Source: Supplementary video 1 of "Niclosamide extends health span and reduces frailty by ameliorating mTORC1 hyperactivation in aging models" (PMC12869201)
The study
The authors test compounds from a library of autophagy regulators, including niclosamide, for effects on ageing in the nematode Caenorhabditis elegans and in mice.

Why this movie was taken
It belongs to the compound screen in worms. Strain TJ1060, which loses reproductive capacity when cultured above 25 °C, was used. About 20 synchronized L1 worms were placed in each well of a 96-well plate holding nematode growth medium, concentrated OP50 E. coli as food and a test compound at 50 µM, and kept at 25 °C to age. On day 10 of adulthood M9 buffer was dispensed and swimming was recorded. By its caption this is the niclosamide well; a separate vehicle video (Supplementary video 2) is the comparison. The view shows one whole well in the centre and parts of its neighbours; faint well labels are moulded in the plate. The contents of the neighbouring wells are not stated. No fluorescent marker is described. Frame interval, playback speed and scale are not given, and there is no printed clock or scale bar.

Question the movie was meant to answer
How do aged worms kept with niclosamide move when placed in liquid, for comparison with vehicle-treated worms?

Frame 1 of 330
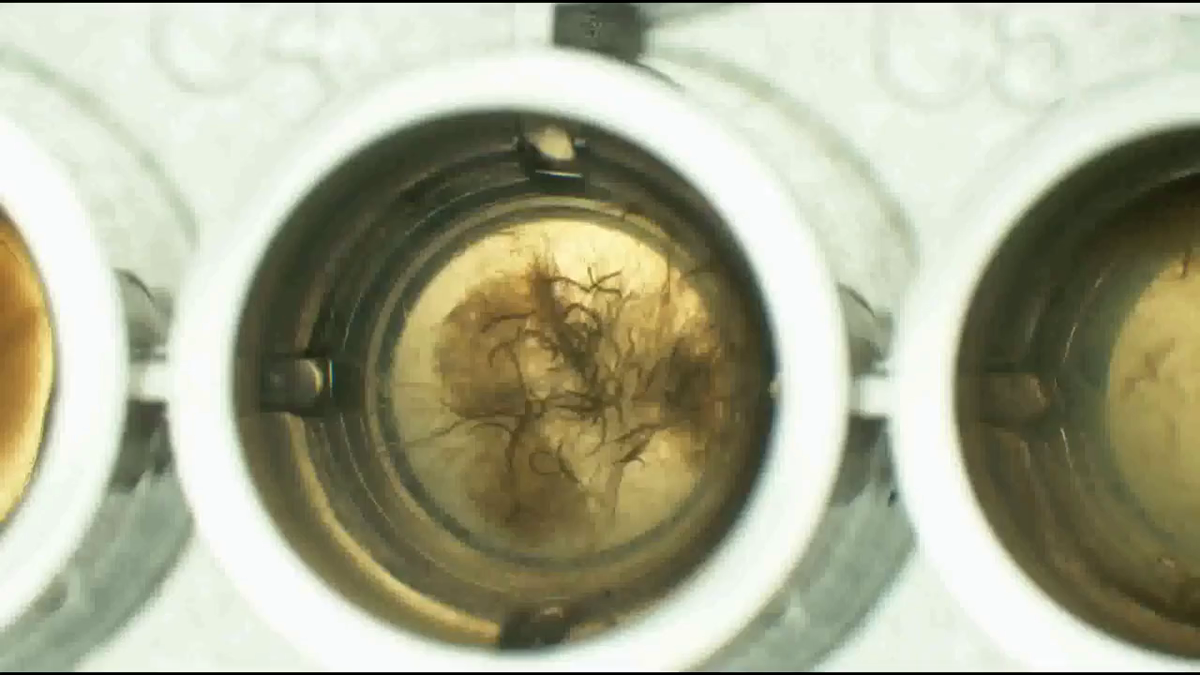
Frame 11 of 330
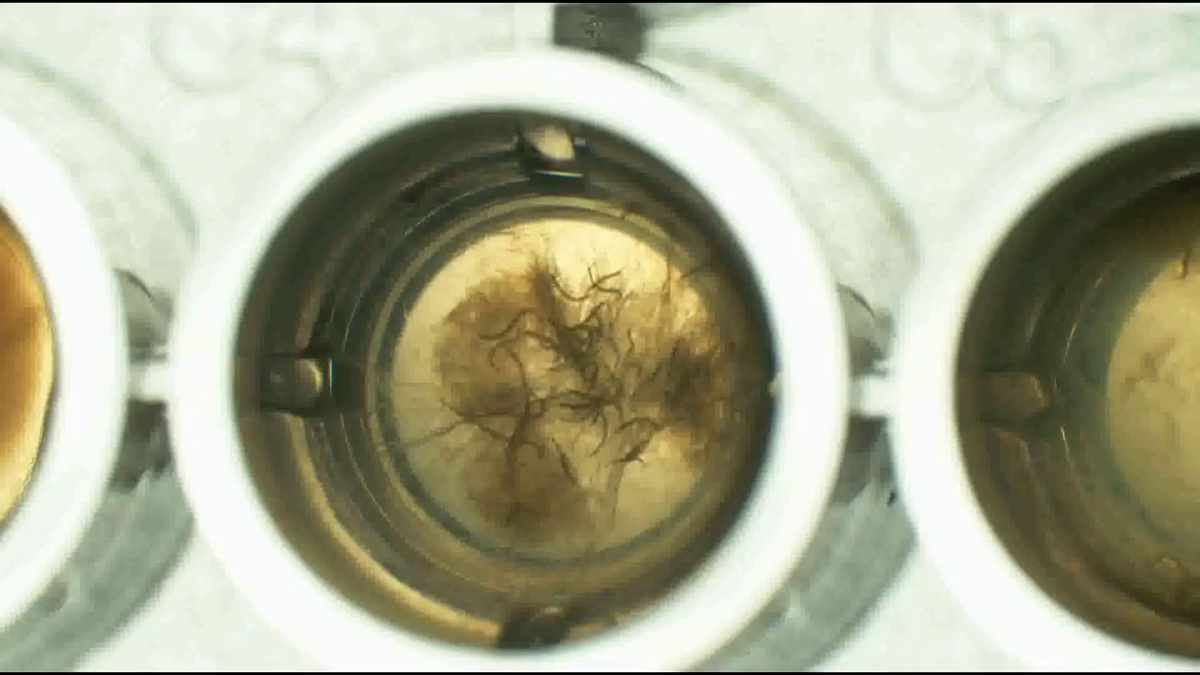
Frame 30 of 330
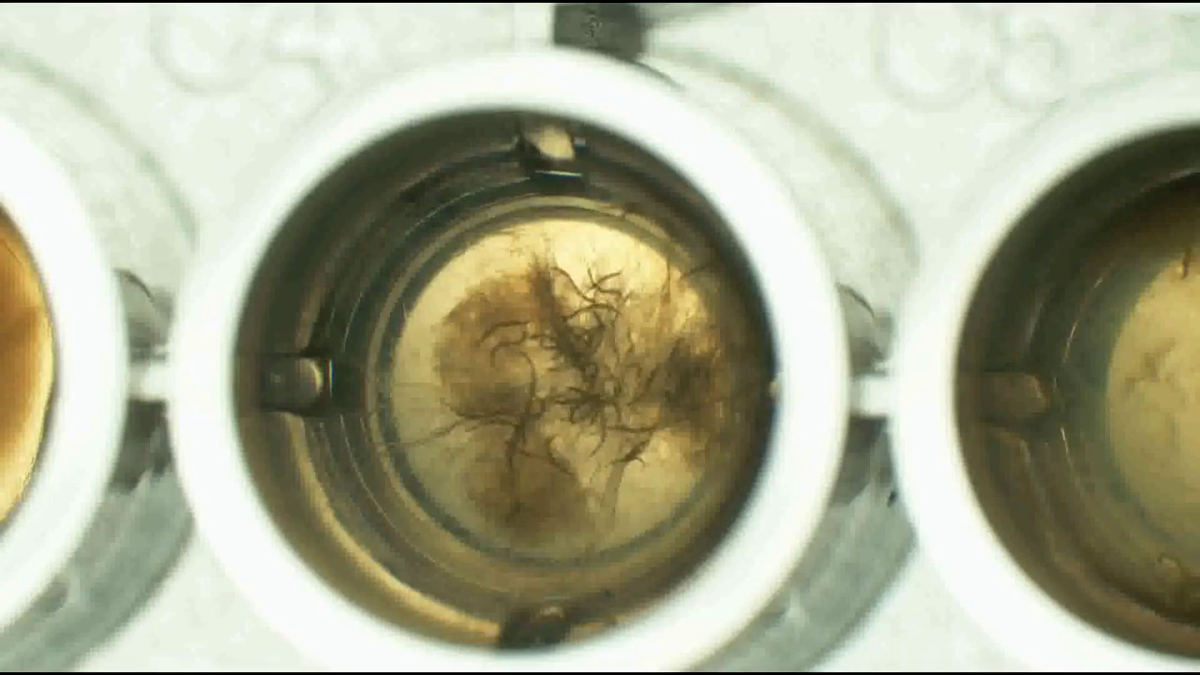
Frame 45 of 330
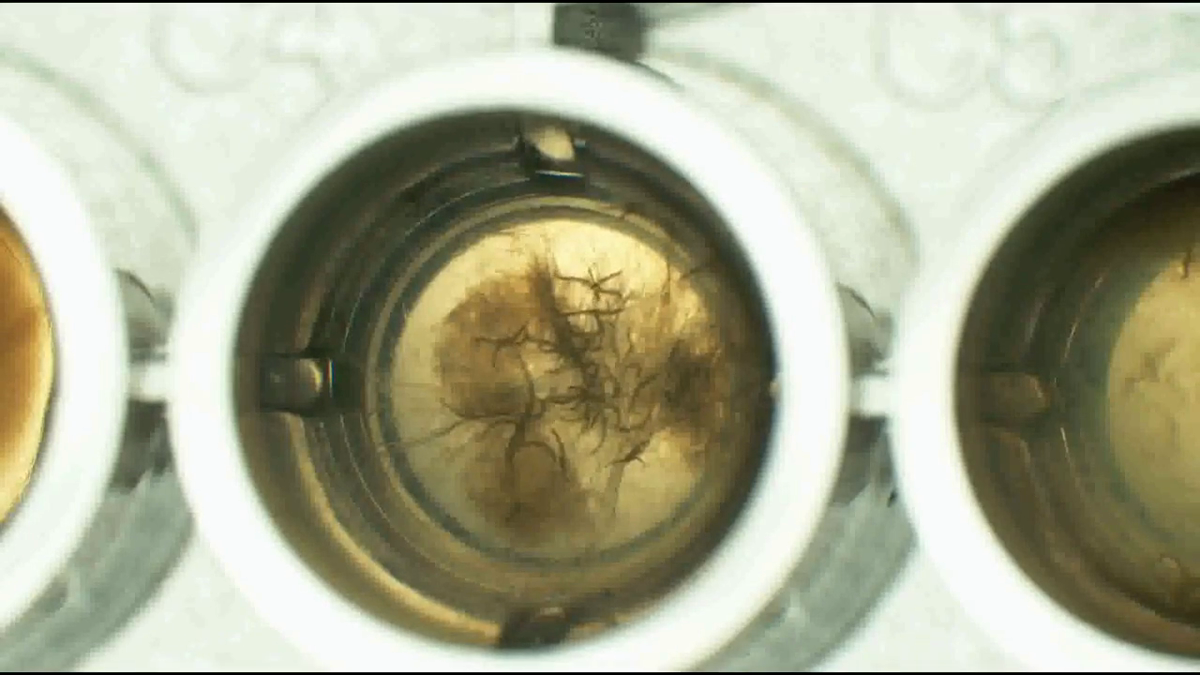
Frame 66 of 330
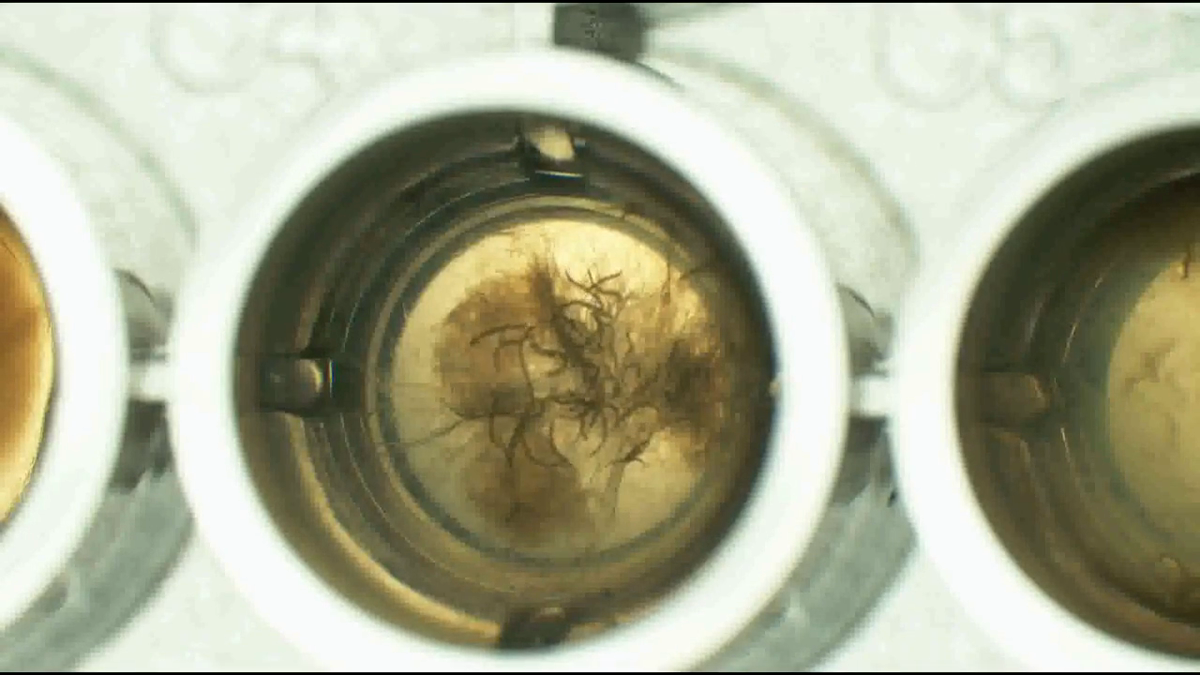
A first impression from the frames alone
Worms swim as if tethered, with one end held in a common hub and the other sweeping free. Seen: the most active bodies radiate from a few shared junctions. Their outer ends swing through large arcs while their inner ends stay in nearly the same place for the whole movie, so repeated bending never frees them. Known: swimming in liquid moves C. elegans slowly, but unattached worms usually still shift or rotate. Adhesive bacteria can also glue Caenorhabditis into star-like clusters in liquid. Inference: the inner ends may be held by sticky food, by cuticle adhesion, by an agar crack or by knotting. This would matter for the screen, because a tethered worm is mechanically loaded and may bend more slowly than a free one, so swim score would partly measure adhesion. The vehicle well also clusters, so a drug-specific cause is not needed.

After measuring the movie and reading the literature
Tangled swimming worms: three followed, none held throughout
Old worms swimming in a crowded well look as if one end is held in a common knot, but in the three that could be followed both ends move by more than half a body length, while worms hidden inside the knot cannot be judged.

Tests the claim needs come first. A worm held in a hub must keep its inner end still while the outer end sweeps. I could run that test on only three worms of about twenty, and it came out against the claim in 3 of 3, one with doubtful identity. It could not be run on the pair or on worms whose inner ends lie in the dark central hub. Whether joining slows bending was tried and failed for weak signal. Which end is held, what holds it and whether bacteria are involved cannot be tested in this movie.

What is seen: the plate is still, and bodies do radiate from a few junctions. In the upper worm, one end moves 82 pixels and the other 76 between frames 104 and 316, against a straight length of about 48. Dense frames show it sliding off the upper junction, although it stays beside the wider cluster and does not return. The left worm's inner end moves 38 pixels and its outer end 50, and the inner tip shows free at about frames 181-227. The slender worm moves about 36 and 42 pixels from frame 104 to 325, but overlaps neighbours, so a swap is possible. A nearly still body moves 10 and 17 pixels by the same readings, so the method can find one.

What goes against my reading: after about frame 232 the left worm seems to turn about a fixed crossing. The fan below the central hub never disperses in sampled frames. I first thought a second worm took the upper worm's place. Its tip does sweep in, but its other end is hidden and its identity uncertain, so exchange is not established.

The vehicle well also has a radiating tangle, so clustering is not specific to niclosamide in these two wells. One vehicle worm lying apart from the tangle keeps one end roughly steady while the other swings, so a steady end alone does not prove joining to a hub.

Best explanation, inferred: overlap among crowded, slow swimmers, without a hold lasting the whole clip, for the three worms followed (about 0.75). Brief holding, and holding inside the hub, remain open. The nearest known case is the bacterial worm-star, an irreversible joining of tails; overlap as a tracking problem is established. The source paper's searched text, worm figures and supplement do not mention clustering of worms. The statement that inner ends stay put for the whole movie is therefore not real for the worms that can be checked, and nothing new is left.

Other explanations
1. Adhesion of one end. For: rooted fan; left worm after about frame 232. Against: 3 of 3 followed worms displace both ends. About 0.1 for a hold through the whole clip in these three, 0.25 for a brief hold in at least one; about 0.35 for at least one hidden worm in the central hub.
2. Entanglement or contact that slows escape. For: dense overlap in both wells. Against: the upper worm slides out (1 of 3). No force or rate test. About 0.3 as contributor.
3. Bacterial worm-star. Known stars join tails of dozens of worms and are irreversible. Here 1 worm leaves a junction; heads and tails cannot be told apart, so tail joining is untested. No contaminant test. About 0.03.
4. Compression or overlap swapping identities. Near-duplicate frames and blocky compression are real; this could affect the slender worm and the second upper worm, less so the densely checked upper worm.
These overlap and do not sum to one.

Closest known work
PMC3898767 (opened), nearest: Leucobacter Verde1 sticks swimming worms by their tails into irreversible stars within minutes. Same: bodies radiating in liquid. Different: here 1 of 3 followed worms leaves its junction; tail joining and bacteria untested.
PMC12757804 (opened): starved worms aggregate on sticky proteinaceous webs on plates. Same: clustering on material. Different: starvation, agar, days.
PMC8402443 (opened): aggregation, overlap and body contact make trackers lose identity and discard data. Same: contact is a measurement problem. Different: plates, no tether.
Left as new: nothing shown.

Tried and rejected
Bend period before and after leaving a junction, by local brightness autocorrelation: left worm about 43 frames early, 45 late (peaks 0.24, 0.19); upper worm near 51 before, 47 after (0.20, 0.01); static control 0.15. Too weak to test loading. Projections for fixed pivots: cannot separate held ends from background. 'A second worm takes the place' in my first draft: withdrawn after wider crops. Left-worm inner tip at frame 223 was probably read about 5-8 px too far right (a check re-look); correcting it would not reduce the displacement. Hidden ends, seconds and millimetres: not obtainable. Vehicle end tracking was not done numerically.

